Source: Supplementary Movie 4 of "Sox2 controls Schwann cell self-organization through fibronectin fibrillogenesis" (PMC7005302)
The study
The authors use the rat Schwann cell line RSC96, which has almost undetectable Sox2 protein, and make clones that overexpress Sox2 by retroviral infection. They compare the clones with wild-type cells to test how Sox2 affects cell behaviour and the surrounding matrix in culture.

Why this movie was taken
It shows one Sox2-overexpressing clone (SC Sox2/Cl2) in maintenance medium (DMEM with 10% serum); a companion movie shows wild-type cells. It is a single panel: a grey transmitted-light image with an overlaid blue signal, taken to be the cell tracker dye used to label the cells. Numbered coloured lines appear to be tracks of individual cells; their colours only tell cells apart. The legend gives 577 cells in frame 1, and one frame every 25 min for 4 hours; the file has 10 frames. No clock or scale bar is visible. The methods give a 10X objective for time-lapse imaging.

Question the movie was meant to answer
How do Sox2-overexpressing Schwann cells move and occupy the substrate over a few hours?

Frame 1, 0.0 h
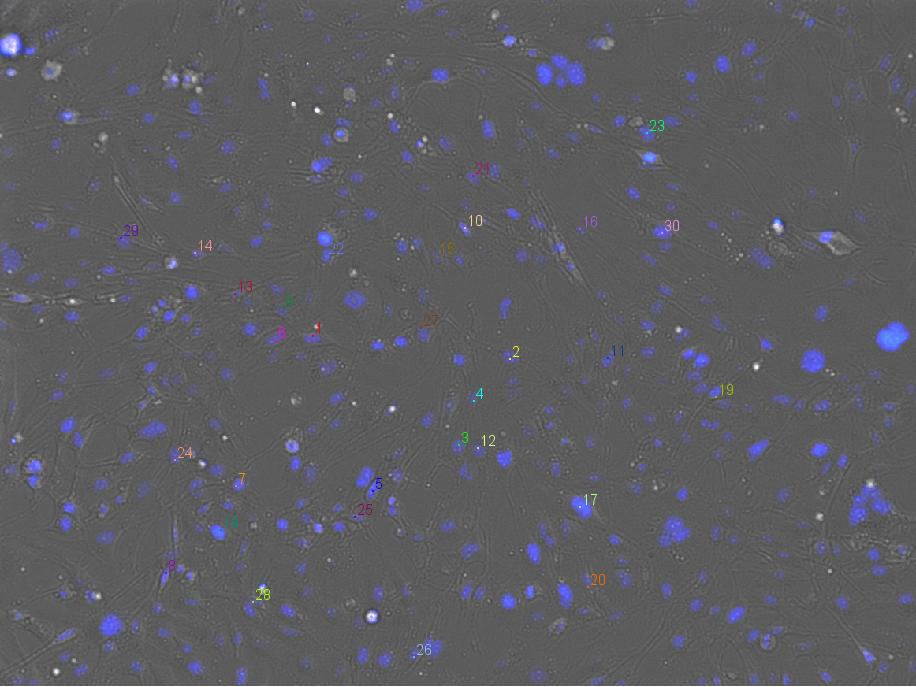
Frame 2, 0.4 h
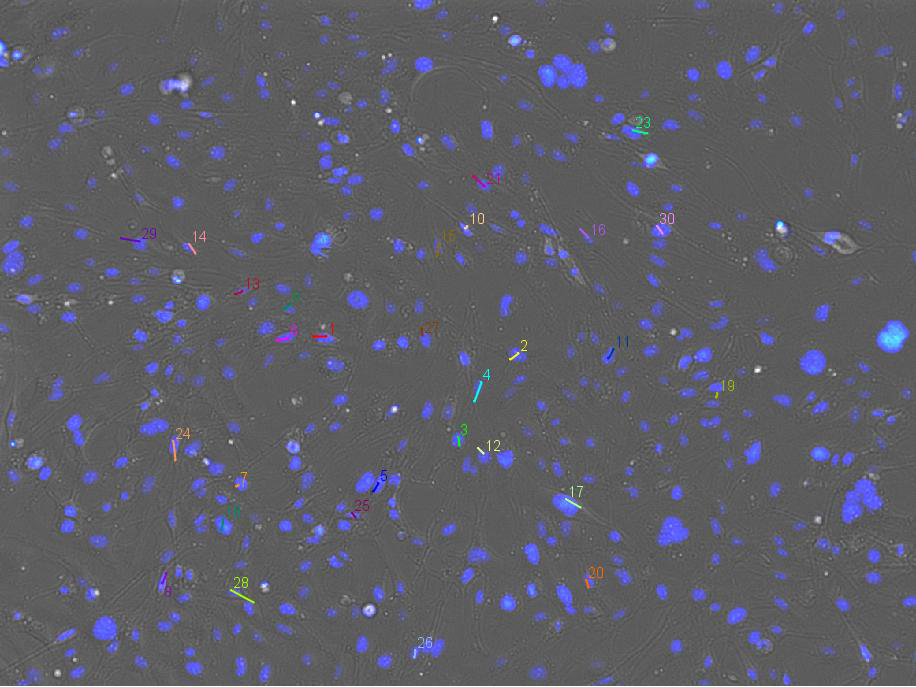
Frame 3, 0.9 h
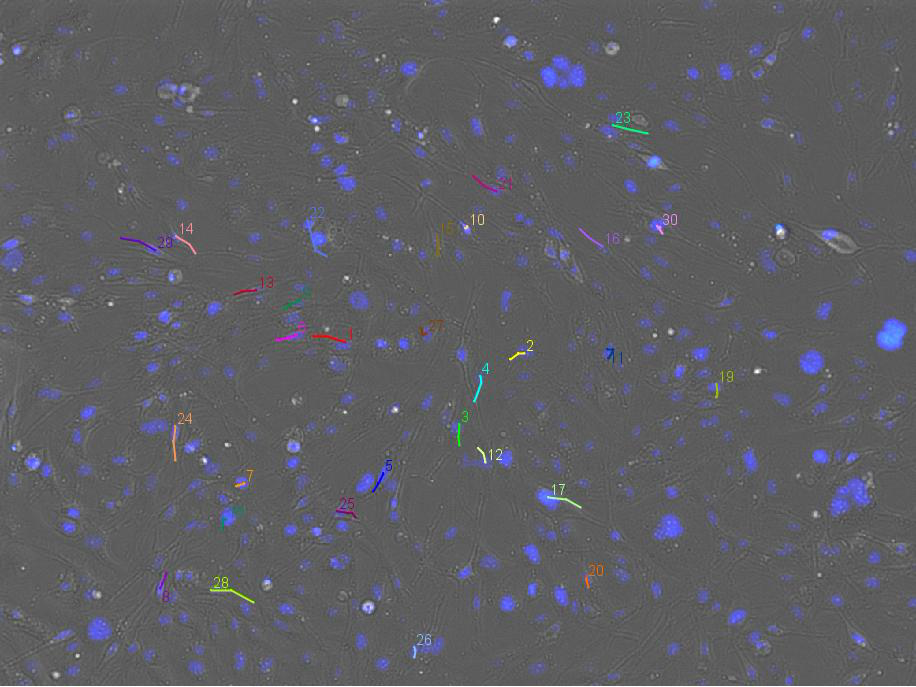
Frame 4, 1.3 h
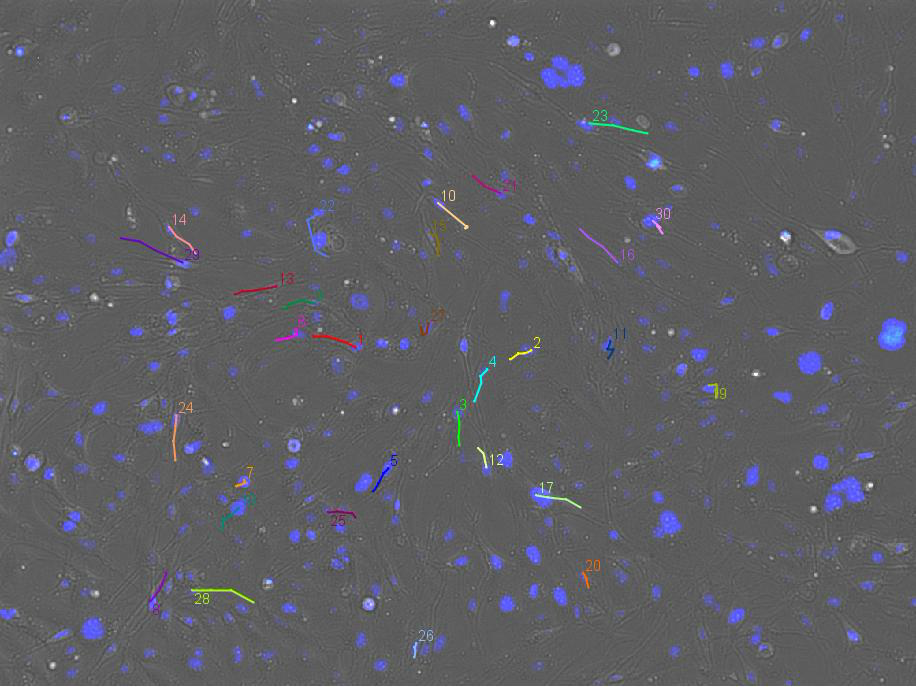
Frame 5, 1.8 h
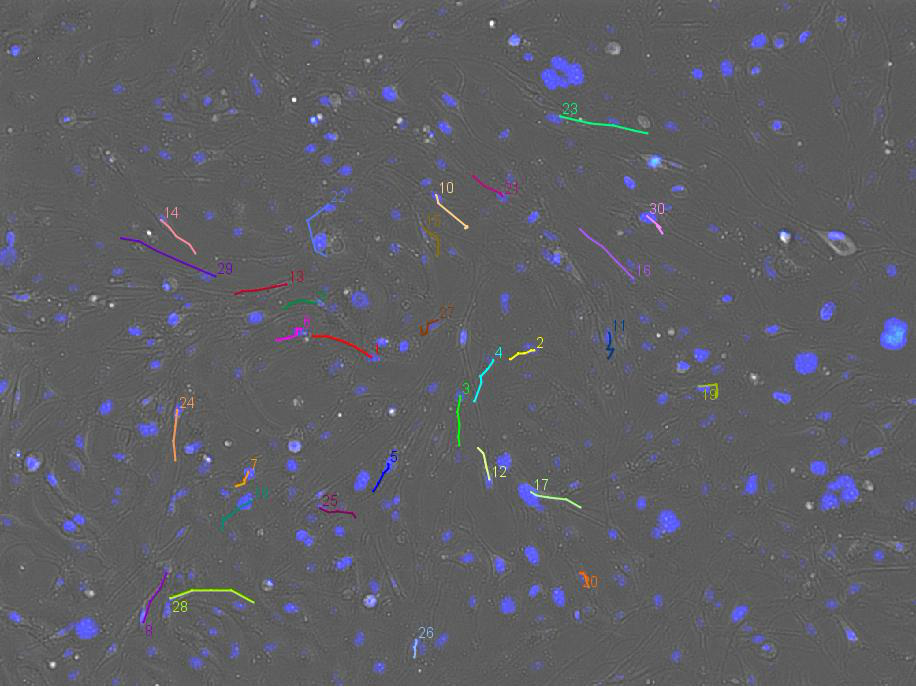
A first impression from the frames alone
Two separate lobed patches open from compact groups into ring- or horseshoe-shaped arrays without losing lobes. Seen: the upper patch opens around a central gap by about 2.2 h. The lower-right patch changes from an elongated compact group to a ring with a gap by about 2.2-2.7 h and an open C by 3.1-4.0 h. No lobe clearly leaves either one. Known: in some multinucleate giant cells the nuclei gather in a ring around a shared microtubule-organising centre. Inference: the patches could be multinucleate cells, made by failed cytokinesis or cell fusion, whose nuclei are being arranged by a common cytoskeleton. An adherent cluster opening a central lumen or gap is the main alternative. The background predicts neither, and two patches making a similar shape change is harder to dismiss than one.

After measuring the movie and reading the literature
Giant lobed nuclear groups persist, not opening rings
Two groups of large nuclei, each probably inside one giant cell, stay together for four hours; only one of the two gains a ring-like gap, neither opens out, and the wild-type film also holds one giant cell.

The tests that would decide the biology cannot be run here: there is no membrane, DNA-content, centrosome or microtubule label, no z-stack, and one field per cell type. Multinucleation and its cause are therefore inference.

What is seen: two lobed blue patches in the Sox2 clone stay whole through all ten frames. Of the two, only one gains a ring-like gap. The lower-right patch starts as an open arch, has little enclosed gap in frames 1-4 (depth 0.07-0.17 of peak), forms a ring at frames 5-7 (0.38-0.45), and then a C. The upper patch shows its gap from the start and no trend. Neither expands. Apparent tightening falls mostly in frames 1-4, when brightness jumps, so I do not claim contraction. Moderate blur can nearly hide a gap. The claim that two separate patches open alike is not supported.

The best explanation is giant cells containing several nuclei or one multilobed nucleus. The lobes look like speckled nuclei, lie in flat territories without visible borders, and stay packed while one patch moves about 49 px. Five large objects persist in the sampled frames 4-10 of the Sox2 field, among 179-215 segmented objects. Three hand-picked wild-type clumps mostly leave or disperse.

Evidence against a Sox2-specific reading is direct. The wild-type movie has one giant object among 348-439, and closer inspection shows that it appears to be a cell, with a notch or hole in frames 4-6 and a horseshoe outline in frame 8. Giant cells are therefore probably present in the parental line as well. A tight cluster of separate cells also remains possible, since the paper reports more clustering in Sox2 cells. A third lobed patch shows no gap trend, which speaks against a general ring programme.

The source paper cites this movie for substrate coverage only; no passage found mentions giant or multinucleate cells. Figures 1, 3, 4 and 6 were viewed. Figure 4a shows a touching group of large SOX2-positive nuclei without comment. Supplementary Figure 1 could not be opened as an image.

The nearest paper I opened, PMC2669054, filmed multinucleate cells arising by failed cytokinesis in sarcoma lines. What remains new is slight: probable giant cells in one RSC96-derived Sox2 clone, with slow re-packing in one patch. Counting giant nuclei in several clones, the empty-vector clone Cl0 and wild type, with membrane and DNA labels, would settle it.

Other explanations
(1) Tight adherent cluster of separate cells: about 25%. For: the paper reports increased clustering of Sox2 cells; membranes are unresolved. Against: no borders seen, patches stay packed while moving; wild-type clumps are a weak control because Sox2 may raise cohesion. (2) Focus, exposure or compression making the gap: a likely contributor to gap depth (about 30%), under 10% as the whole story. For: frame 2 boost, blur erases the gap. Against: lower-right gap is consistently present in frames 5-10 at stable display. (3) Active centrosomal ring formation: about 7%. Against: 1 of 2 patches starts with its gap, 0 of 2 expand, the third lobed patch (667,523) shows no trend (gap depth 0.09-0.21). The bright lobed object at right varies from 0.13 to 0.36 with a peak in frames 7-8 and lies near the image edge, so it is not a clean case either way. (4) One polylobed nucleus rather than several: not separable here.

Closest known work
PMC2669054 (opened in passages) is nearest: time-lapse of two myxofibrosarcoma lines, in which most multinucleate cells arose by acytokinetic division and one seemed to be by fusion. Same: multinucleate giant cells filmed in culture. Different: cell type, origin seen there and not here, no Sox2. PMC11269155 (opened in passages): review of polyploid giant cancer cells, one giant nucleus or several. PMC7002012 (opened in passages): trigeminal Schwann cells become multinucleate on bacterial infection; same lineage, different cause. PMC8322210 (abstract only): PRL3-induced giant cells co-express SOX2, mostly through incomplete cytokinesis. PMC2225390 (abstract only): floret-like multinucleate giant cells in neurofibroma. No search result described giant cells in RSC96. Left as new: only probable giant cells in an RSC96-derived Sox2 clone, with slow nuclear re-packing in 1 patch.

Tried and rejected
First-round claim that wild type has no real giant cell: withdrawn after a check. First-round claim that both patches contract: narrowed after a check showed most of it in unstable frames 1-4. Hole area by threshold was unstable. Four-lobe tracking fixes lobe number in advance; BIC mostly agrees. Giant-blob counts are descriptive and depend on threshold; one transient 592-px object and a track-crossed region were not counted as persistent. Movies 1 and 2 do not resolve nuclei. Searches for nuclear rings gave mainly fungi, plants and osteoclasts.

